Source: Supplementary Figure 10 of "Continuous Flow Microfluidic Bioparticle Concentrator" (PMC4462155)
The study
The authors build microfluidic channels meant to reduce the volume of a cell suspension without centrifugation. Curved focusing units (lower side) use inertial forces to form a cell-free region, and fluid is siphoned into a parallel side channel (upper side). Product (lower) and waste (upper) leave by separate outlets.

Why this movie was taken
It belongs to the tests of input cell concentration. White blood cells (buffy coat) are run through the 10x device (26 units, 10% siphon per unit, channels about 52 µm deep) at 5 × 10^6 cells per mL; the concentration series was run at 500 µL/min. High-speed, single-panel greyscale imaging, apparently brightfield without a fluorescent marker. The first frame shows a wide entrance with kite-shaped posts, the last the outlet split, so the view changes position along the device. Dark specks fixed in the image across positions are probably on the optics. No clock or scale bar; frame rate not stated; many frames are repeats.

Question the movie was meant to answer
At this input concentration, how do the cells move and distribute in the focusing and side channels at different positions along the device?

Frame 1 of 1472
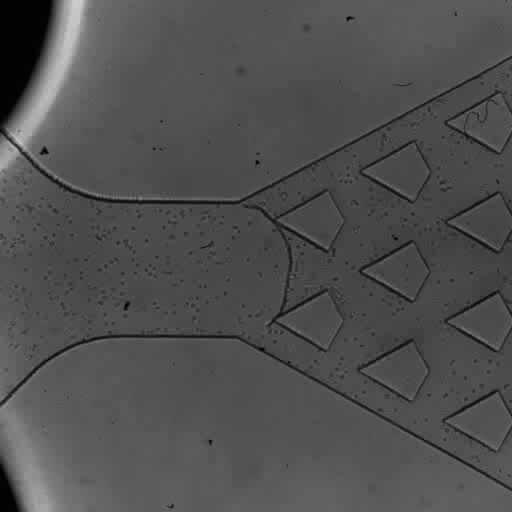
White blood cells from a buffy coat, probably with some leftover red cells and platelets, are entering a device that concentrates them by flow alone. The cells are passive passengers. In curved channels like those downstream, shear-gradient and wall lift, together with curvature-driven secondary flow, are known to push cells of roughly 7–15 µm away from one wall. Each unit can then siphon some of the fluid from the cell-free layer into the side channel. Over 26 units the design aims for about tenfold denser cells; a full 10% taken 26 times would compound to about fifteenfold, so the effective share is probably nearer 8–9%.

The test here is crowding. At 5 × 10^6 per mL the cells fill well under 1% of the volume, yet average spacing is only about 60 µm, close to the channel depth. As they concentrate, neighbours may disturb each other's focusing and spill cells into the waste.

At this entrance the cells are still unfocused: they lie scattered across the full width, from wall to wall, with no cell-free layer. Most appear single, though a few sit in small groups, either loose aggregates or chance overlaps. The kite-shaped posts probably act as a coarse filter; a long fibre bows downstream across the first pair, apparently caught, while cells are present beyond it. A single frame cannot show their speed.

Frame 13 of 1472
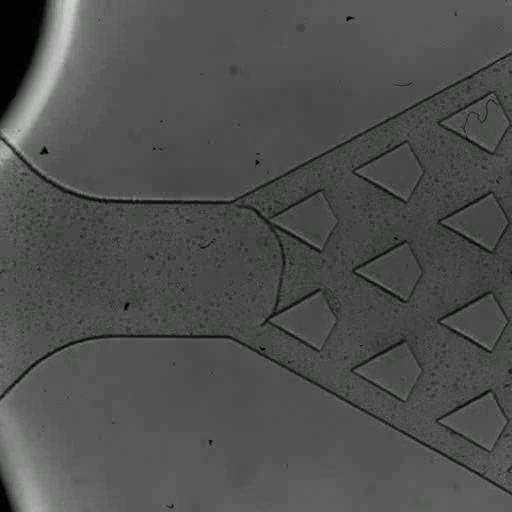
The flow keeps replacing the cells at the entrance, and they are still unsorted. Their arrangement differs in every distinct image, so cells move farther than their spacing between images and cannot be followed singly; true speed remains unknown. They still reach both walls and pass between the posts on all sides, with no cell-free layer. That fits a wide inlet: lift forces scale steeply with velocity and cell size relative to the channel, so they should be weak here.

The small groups seen earlier do not stand out now, and cells look more evenly scattered, so chance overlap is likelier than widespread clumping, though compression of the first image may contribute. The apparent rise in cell number is therefore not safe evidence of concentration.

The fibre stays hooked on the first posts as the view begins shifting downstream, confirming it is caught in the device. Cells continue past it, so it holds without visibly blocking the flow.

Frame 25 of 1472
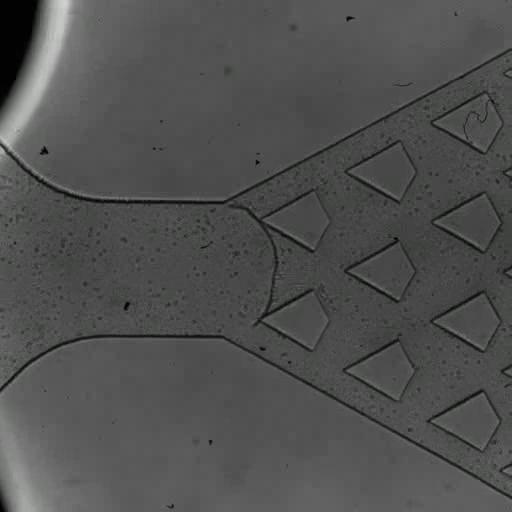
The cells are still being delivered as a mixed, unsorted stream, with no sign of progress toward focusing. Fresh cells replace the old ones in each distinct image, and they still reach both walls and fill the gaps between posts. Local crowding varies without a trend, as expected for randomly spaced cells sampled from a fast stream, with compression adding some of the variation. Where the inlet widens into the post array, the same flow has a broader path, so cells there should slow on average, weakening sideways lift further. Any migration across the shallow depth would be hidden in this view.

The caught fibre keeps its downstream bow as the view creeps along the device, consistent with fairly steady drag. A small textured patch beside the downstream shoulder of one first-row post also stays with that post while free cells change around it. It is probably lodged debris or a few adhering cells, and it has not visibly grown, so there is no sign of progressive clogging.

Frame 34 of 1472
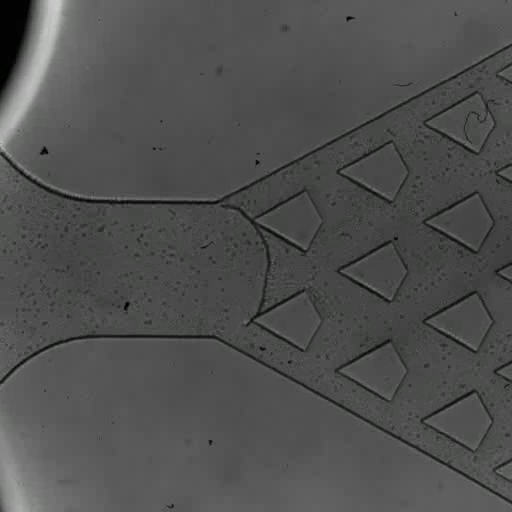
The cells remain an unsorted suspension, with no detectable progress toward focusing. They still occupy the inlet neck from wall to wall and enter the gaps between posts, without a persistent cell-free margin. They look sparser and more distinct for a moment, then crowded again. Chance spacing and compression explain that reversal better than a change in the concentration delivered.

The fibre keeps its anchoring points and downstream bow as the view creeps along the device. The flow therefore holds it under tension without visibly dislodging it, and cells still appear beyond it, so any obstruction is partial. Fine texture also persists just behind the fibre and beside the post shoulder. It could be trapped small material, but it is too faint to identify as adherent cells and shows no clear growth.

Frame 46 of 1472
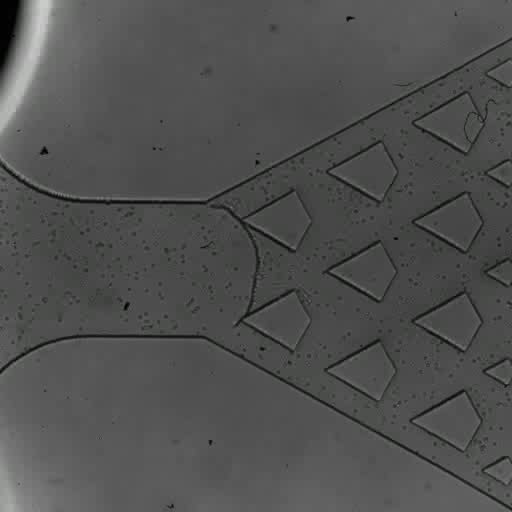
The cells are still arriving as a dilute, unfocused suspension, and nothing suggests that sorting has begun. They reach close to both walls of the inlet neck and spread through the post gaps and along the flaring side walls, as expected where wide channels leave inertial lift weak. In the clearest view of this interval, most cells stand apart as single round bodies. A few pairs and small groups lie in the neck, but they are no closer than randomly placed cells of the same number would be, so chance neighbours suffice to explain them. The apparent thinning coincides with a sharper image, so it is not evidence that fewer cells are being delivered.

The fibre keeps its anchors and bow, so the drag on it still does not visibly dislodge it. The faint texture just behind it, the small granules along it and the patch at the post shoulder all keep their places on the device, so they belong to it or to stuck material rather than to passing cells. They show no clear build-up.

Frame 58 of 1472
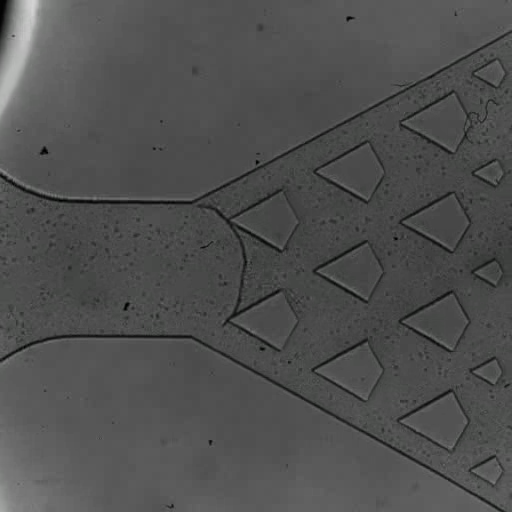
The cells are still passing through as an unsorted suspension, reaching both walls of the neck and spreading between the posts in every distinct image. They look smaller and fainter than before, but the image has softened, so this does not show a change in the cells.

The newly visible row of smaller posts probably belongs to the same coarse filter. The gaps between the large posts are many cell diameters wide, so single cells pass freely, while long fibres and large clumps would be held back. If the cells are about 10 µm across, the neck is roughly 300–400 µm wide. On that scale, though, the visible bodies are about three to five times as numerous as 5 × 10^6 per mL would give in a 52 µm deep channel. Either many of them are leftover red cells, or the true scale is larger. At 500 µL/min, if that rate was used here, the cells would average a few tenths of a metre per second and cross the neck in a few milliseconds, consistent with our inability to follow them.

The fibre spanning the first posts keeps its bow and the shoulder patch remains, without visible build-up. The thin curled fibre near a later post stays put as the post shifts, so it is probably on the optics.

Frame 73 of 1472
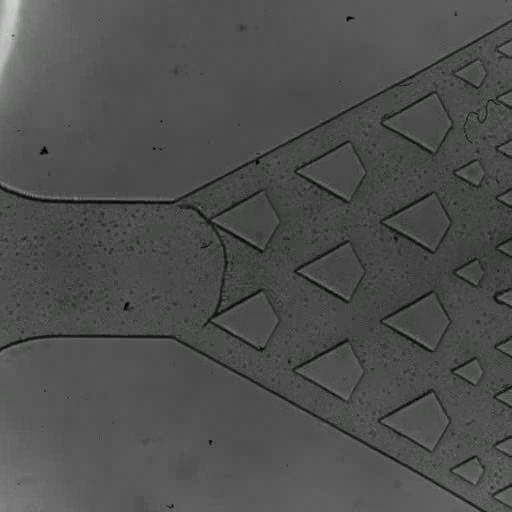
The cells are still travelling as an unsorted suspension, with no sign of focusing. They are denser in one half of the neck through every distinct image of this interval, although the individual cells change each time. A bias that outlasts the cells is more than chance spacing; the inlet is probably delivering the suspension unevenly. It is unlikely to be lift, because cells still reach both walls and no clear margin forms.

The newly visible row of small posts stands about twice as densely as the row before it, which supports a graded filter, with coarse gaps first and finer ones next. On the rough scale used earlier, these finer openings should still be several cell diameters wide, letting single white cells through while stopping clumps.

The fibre keeps its anchors and bow, with granules still beside it, and the shoulder patch stays on its post without growing. The curled fibre has not moved with the posts, confirming that it is not in the flow.

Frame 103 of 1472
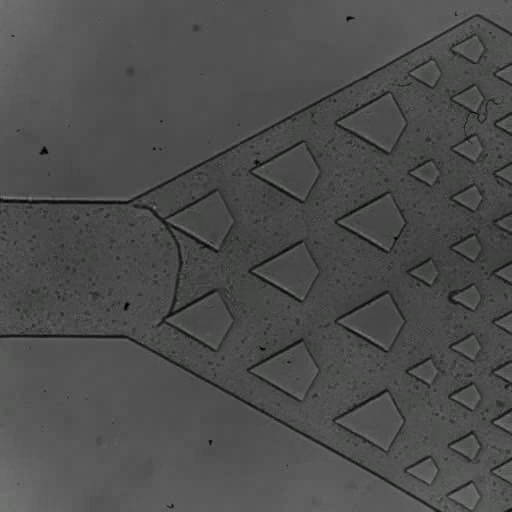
The cells are still spread through the filter as an unsorted suspension. They reach the neck walls, the post gaps and the sloping side walls with no persistent cell-free margin, and the two halves of the neck have now nearly evened out. The earlier imbalance was therefore a passing unevenness in delivery rather than a focusing position.

The outer wall now turns at the filter's widest point, about three to four times the neck width. If depth is constant, the cells should slow considerably on the way here despite the space taken by posts, and lift should stay weak.

The filter is probably holding material at a second place: a dark loop wraps the upstream tip of one fine post and shifts with it, while the fibre keeps its bow. The shoulder patch also moves with its post. Neither visibly grows, and cells continue to appear around the posts.

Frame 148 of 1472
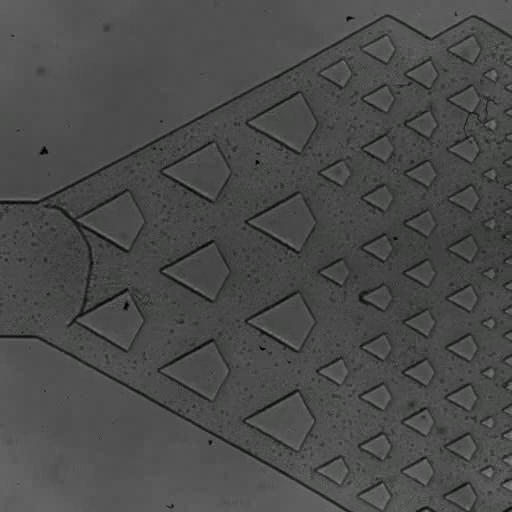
The cells are still crossing the filter as a mixed, unfocused suspension. They spread through the large posts and into the finer rows, again in a new arrangement in each distinct image, with no lasting margin or visible pile-up ahead of the smaller gaps.

The outer wall turns inward and then outward again, so it zigzags alongside staggered post rows at nearly constant overall width. Spreading the flow over many parallel gaps probably keeps it passable if a few block.

A third, smaller post size now comes into view, confirming the graded filter. On the earlier rough scale its gaps are perhaps 30 µm or more, still a few white-cell diameters, so single cells should pass while sizeable clumps may not.

The dark loop remains on its post tip as the view shifts, strengthening the case for trapped material. The fibre and shoulder patch also persist without clear growth.

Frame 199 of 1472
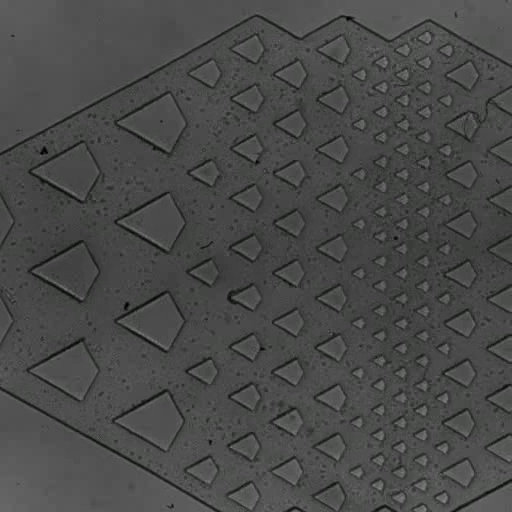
The cells are still crossing the filter as an unsorted suspension, and now they can be seen among the finest posts too. Scattered cells appear before, within and beyond this band, with no lasting pile-up ahead of it, so single cells are evidently getting through. Clearer moments show cells in pairs and loose groups among the large posts, but these change between images, so chance neighbours remain as likely as adhesion.

The finest posts form a narrow staggered band, after which posts become larger again and the outer wall turns steadily inward. The filter is therefore coarse, then fine, then coarse. The later posts probably support the roof and guide flow more than they catch material. As the walls converge, the cells should speed up again, although their speed cannot be measured here.

The dark loop still moves with its post tip and has not visibly grown. The large fibre held its bow until it left view.

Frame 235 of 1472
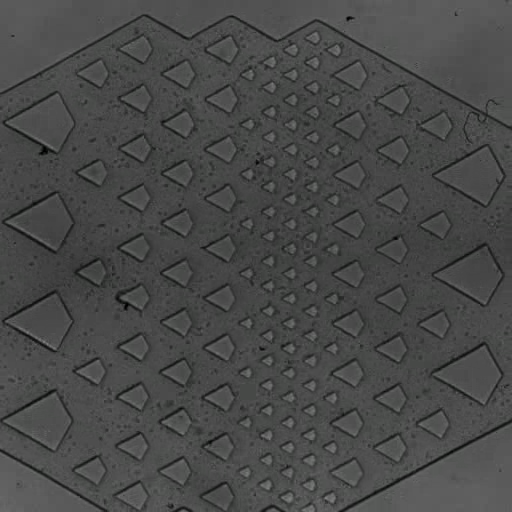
The cells are passing through the finest posts and out into wider gaps, still as an unsorted suspension. Scattered cells appear before, within and beyond the fine band, reaching towards the converging walls, with no lasting pile-up or cell-free margin. The filter is therefore not visibly holding single cells back, although these images cannot show whether it removes some clumps or changes the cell count.

Medium and then large posts now follow the fine ones, so the coarse-fine-coarse layout is nearly mirrored. The exit posts probably support the roof and gather the flow gradually as the walls converge. The cells should speed up there, but they still cannot be tracked between images.

The loop on its post tip has not visibly grown: its added dark spot is an optical speck crossing behind it in the view. One smaller post carries dark spots within its own outline, with blurred round blobs beside it that travel with the device. Spots over a solid post cannot be cells in the flow, so this is more likely dirt on the chip's outer surface than adherent cells.

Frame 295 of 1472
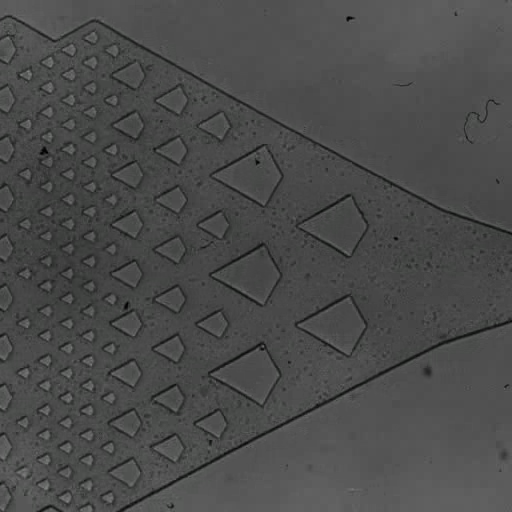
The cells are now leaving the filter and being gathered into a single converging stream, still unsorted. Beyond the last large posts they occupy the whole open funnel and come close to both walls. One side looks sparse in one image and filled in the next, so no cell-free margin persists.

The visible exit is already less than a fifth of the chamber's width. If depth is constant, the cells should speed up at least several-fold here, though they still cannot be tracked. Narrowing alone does not concentrate them, because the fluid and cells speed up together. It does set up focusing: inertial lift rises roughly with velocity squared, so it should start to matter only in the narrower channel ahead.

The loop stayed on its post tip until it left view, without visible growth. Cells show no lasting pile-up at the fine posts or around the exit posts, so the filter is not visibly clogging at this cell density.

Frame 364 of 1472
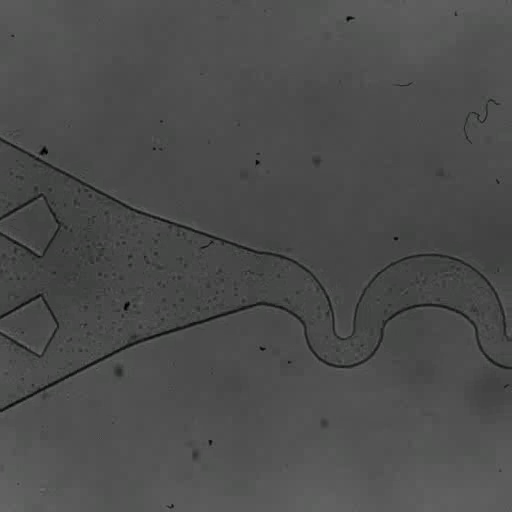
The cells are leaving the funnel, still unsorted, and entering the first curves, where focusing should begin. They remain scattered close to both funnel walls up to its exit, so neither the filter nor the convergence has visibly ordered them.

The channel then alternates a tight, narrow bend with a broader one nearly twice as wide. If depth is constant, cells should speed up in the tight bend, strengthening both inertial lift and the secondary flow that stirs fluid across the channel. In other asymmetric serpentines, unequal bends keep these opposing sideways drags from cancelling, so cells gather at a preferred position.

That is not yet demonstrable here. Cells in the bends appear as faint, poorly resolved grains, probably because faster motion and compression soften them, and I cannot identify a dependable cell-free margin. No side channel joins these first bends, so the cells are probably being pre-focused before any fluid is siphoned, and concentration should still be unchanged.

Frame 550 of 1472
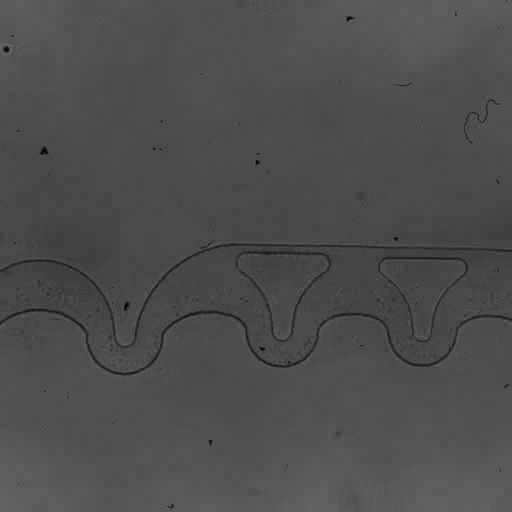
The cells are now focusing: over about five tight bends, the scattered suspension has shifted toward the side of the channel away from the future siphon. In the first broad bend they still occupy much of the width. By the last ones before the side channel, most lie in the half nearer the inner wall, and the outer part is largely clear. The margin persists from bend to bend while individual cells change, so chance spacing no longer explains it. Lift probably balances the drag of the curvature-driven secondary flow there. The cells form a loose band rather than a single file, perhaps because they vary in size and crowd one another.

This only rearranges cells; concentration should begin where the first funnel-shaped islands open the side channel. Its narrow start should limit how much fluid leaves. The cells remain mainly on the lower side past these openings, and I can identify none in the side channel, though fast or small cells could be missed.

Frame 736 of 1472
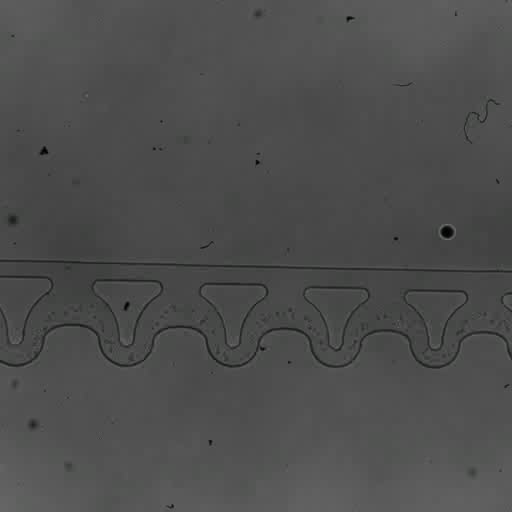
The cells are now being concentrated by retention: about ten siphon islands have come into view, and the cells stay in the focusing channel while fluid can leave past them. In each broad bend they form a loose arched band nearer the lower wall, leaving the siphon side clear. In tight bends they spread over more of the width, yet the band re-forms afterwards, so focusing is renewed at every unit.

Downstream, the focusing channel narrows and its repeats shorten while the side channel widens. That probably keeps the dwindling main flow fast enough for lift as the waste stream grows. If each siphon removes about 10%, ten units should make the cells up to threefold denser. They do look more crowded in places, but sharper imaging prevents a reliable count.

I still see no clear cells in the side channel. A faint spot by its outer wall shifts with the device, so it is fixed debris rather than an escaping cell.

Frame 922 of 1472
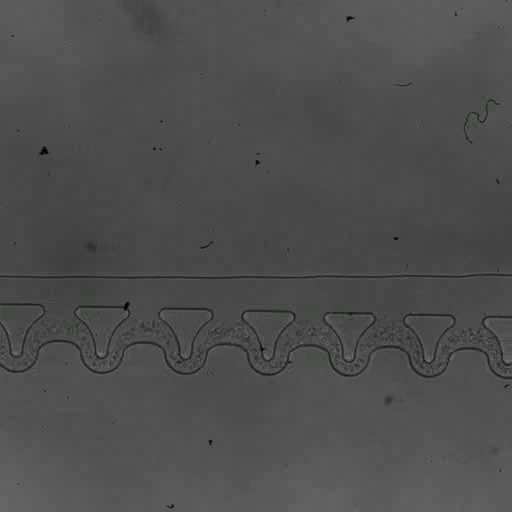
The cells have become much more crowded in the focusing channel, now clear enough to support concentration by siphoning. Sparse cells in the broad bends give way, unit by unit, to a dense speckled band, while the side channel beyond the islands widens and shows no clear cells. Part of the crowding probably reflects the shrinking focusing channel, which squeezes the band, but narrowing alone would not pack so many more cells into each bend.

Roughly ten more units have passed, so the cells may be about five to eight times denser than at the inlet. Their average spacing would then be around 30 µm, only a few cell diameters, and closer within the band. The band has thickened across the broad bends and its clear siphon-side margin has narrowed, while the tight bends are filled nearly wall to wall. Neighbours probably now disturb one another's focusing through hydrodynamic interactions and collisions. The margin still persists at each opening, so crowding has not visibly caused spillover, although faint or fast cells could be missed.

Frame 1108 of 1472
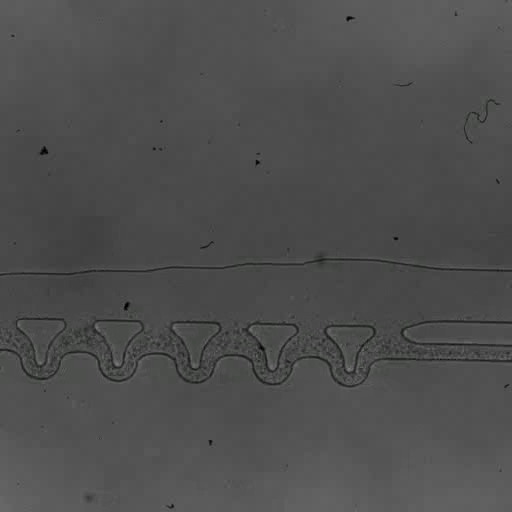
The cells are reaching the end of concentration, and focusing now looks close to its crowding limit. In the last units they fill the tight bends wall to wall and nearly the whole of each broad bend, so the clear siphon-side margin has almost vanished at the openings. If enrichment is near the intended tenfold, cells would be about 27 µm apart on average yet still only about 3% of the volume. Seen through the channel depth, they look more packed than they are, but collisions and flow disturbances from neighbours probably widen the band.

A few small specks now appear just above the last islands, in different places in successive images. They are probably cells slipping into the waste, which qualifies my earlier finding of no spillover, although platelets or red cells are possible. The rest of the side channel stays largely clear.

After the last island, a long divider separates the streams: the narrow product channel carries a dense suspension across its width, while the wider waste channel carries almost no visible cells.

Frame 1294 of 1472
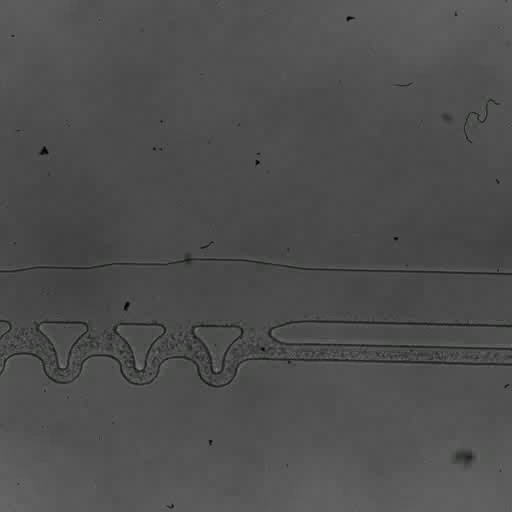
The cells have finished being concentrated and are now simply being kept apart: past the last island the divider stops any further exchange, so each stream's content is set. In the last units and the product channel, the crowded suspension renews its speckle in each distinct image while spreading over most of the width, so the enriched state looks steady. No lasting pile-up forms at the divider tip.

A small loss to waste now looks more likely. Scattered specks sit just above the last islands and also along the waste side of the divider, while the rest of the waste channel stays almost empty. If flow there is orderly, as expected at this scale, fluid siphoned earlier lies nearer the outer wall, so these cells probably left in the last units. That fits spillover from the edge of an overcrowded band better than cells too small to focus, which should leak at every unit and spread more widely. Faint platelets could still be missed.

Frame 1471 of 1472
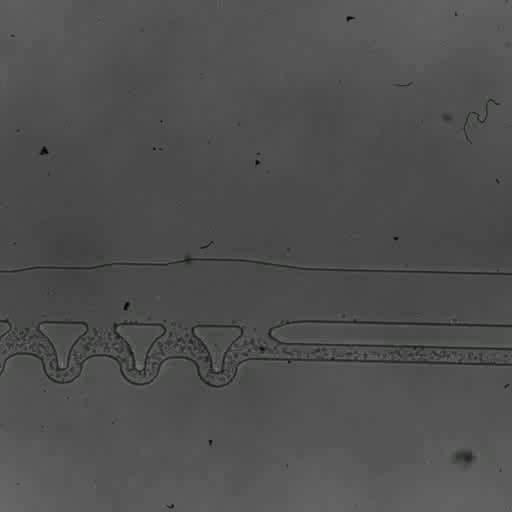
The cells have reached a steady end state: the focusing channel keeps delivering a crowded suspension, which the divider carries into the product outlet while the siphoned fluid leaves nearly clear. With the view now still, the cells take a new arrangement in each distinct image, yet they fill the last bends and the product channel much as before, with no lasting pile-up at the divider tip. They look coarser and more distinct at the end, but the image is sharper, so this does not show clumping or a change in density.

A few specks still ride just above the last islands and hug the waste side of the divider. Their positions change, so they are moving cells or cell-sized particles, not fixed debris. This persistence supports a small, continuing spillover from the overcrowded edge of the band. At this input density, focusing therefore appears to retain most visible cells with little margin left, although the movie cannot give the actual yield or enrichment.

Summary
White blood cells are concentrated here by keeping them in one channel while fluid is drawn off beside them. The cells are passive: lift and curvature-driven secondary flow probably position them. The view travels along the device, coming to rest only near the end, so frame numbers mostly mark position, and real times are unknown.

From frames 1 to 295 the cells cross the inlet and a graded post filter unsorted, spread wall to wall, without visible clogging; one half of the neck is denser for a while, probably from uneven delivery. They enter the first curves around frame 364. Over the four broad bends before the side channel, the share of cells in the outer third falls from about 27% to 2%, leaving a clear margin by frame 550. At frame 736, after about ten of the 26 islands, they form a loose band that re-forms in each broad bend, with no clear cells in the side channel. By frame 922 the band is dense and its margin narrower. By frame 1108 crowded cells fill most of the last bends, and a few specks appear in the waste beside the last five islands. Through frame 1471 the divider keeps a dense product apart from a nearly clear waste stream.

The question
The movie answers the question partly. It shows distribution well: cells are unfocused in the inlet and filter (frames 1–295), gathered toward the lower side by frame 550, held in a band below a clear siphon margin at frame 736, and crowded across most of the focusing channel from frame 1108. The side channel shows no clear cells until specks become regular beside islands 22–26 (frames 1108–1471). At this input density, focusing thus appears to retain most visible cells but runs short of margin near the end. The paper's other movie, with a much longer siphon cascade, shows the same order more strongly: waste-side cells appear once the bends are full, then form a growing layer. Motion is not resolved: cells rearrange between distinct images, so speeds and paths are unknown. Yield and enrichment cannot be measured, and since I do not know the other movie's input density, a concentration effect cannot be isolated.

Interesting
1. The specks along the waste side of the divider (frames 1294–1471) are probably cells spilling from an overcrowded band, because they begin only at the last islands; red cells or platelets remain possible. I am fairly sure they move, but unsure what they are. Staining and counting both outlets by cell type and size, across input densities, would tell; a selective loss of small lymphocytes would bias the product.

2. The cells form a loose band rather than a single file even while still fairly sparse (frames 550–736). Size differences among lymphocytes, granulocytes and monocytes could set different positions, although unfinished focusing is also possible. I am moderately sure of the spread, not its cause. Purified, labelled subsets run at low density would separate these.

3. If the visible bodies are about 10 µm across, the inlet (frames 1–103) holds roughly three to five times more of them than 5 × 10^6 per mL should give. Many could be leftover red cells, or the scale could be larger than I assume; I cannot tell which. A scale bar, and counting CD45-positive cells against all visible bodies at the inlet, would decide, and would show whether red cells add to the crowding.

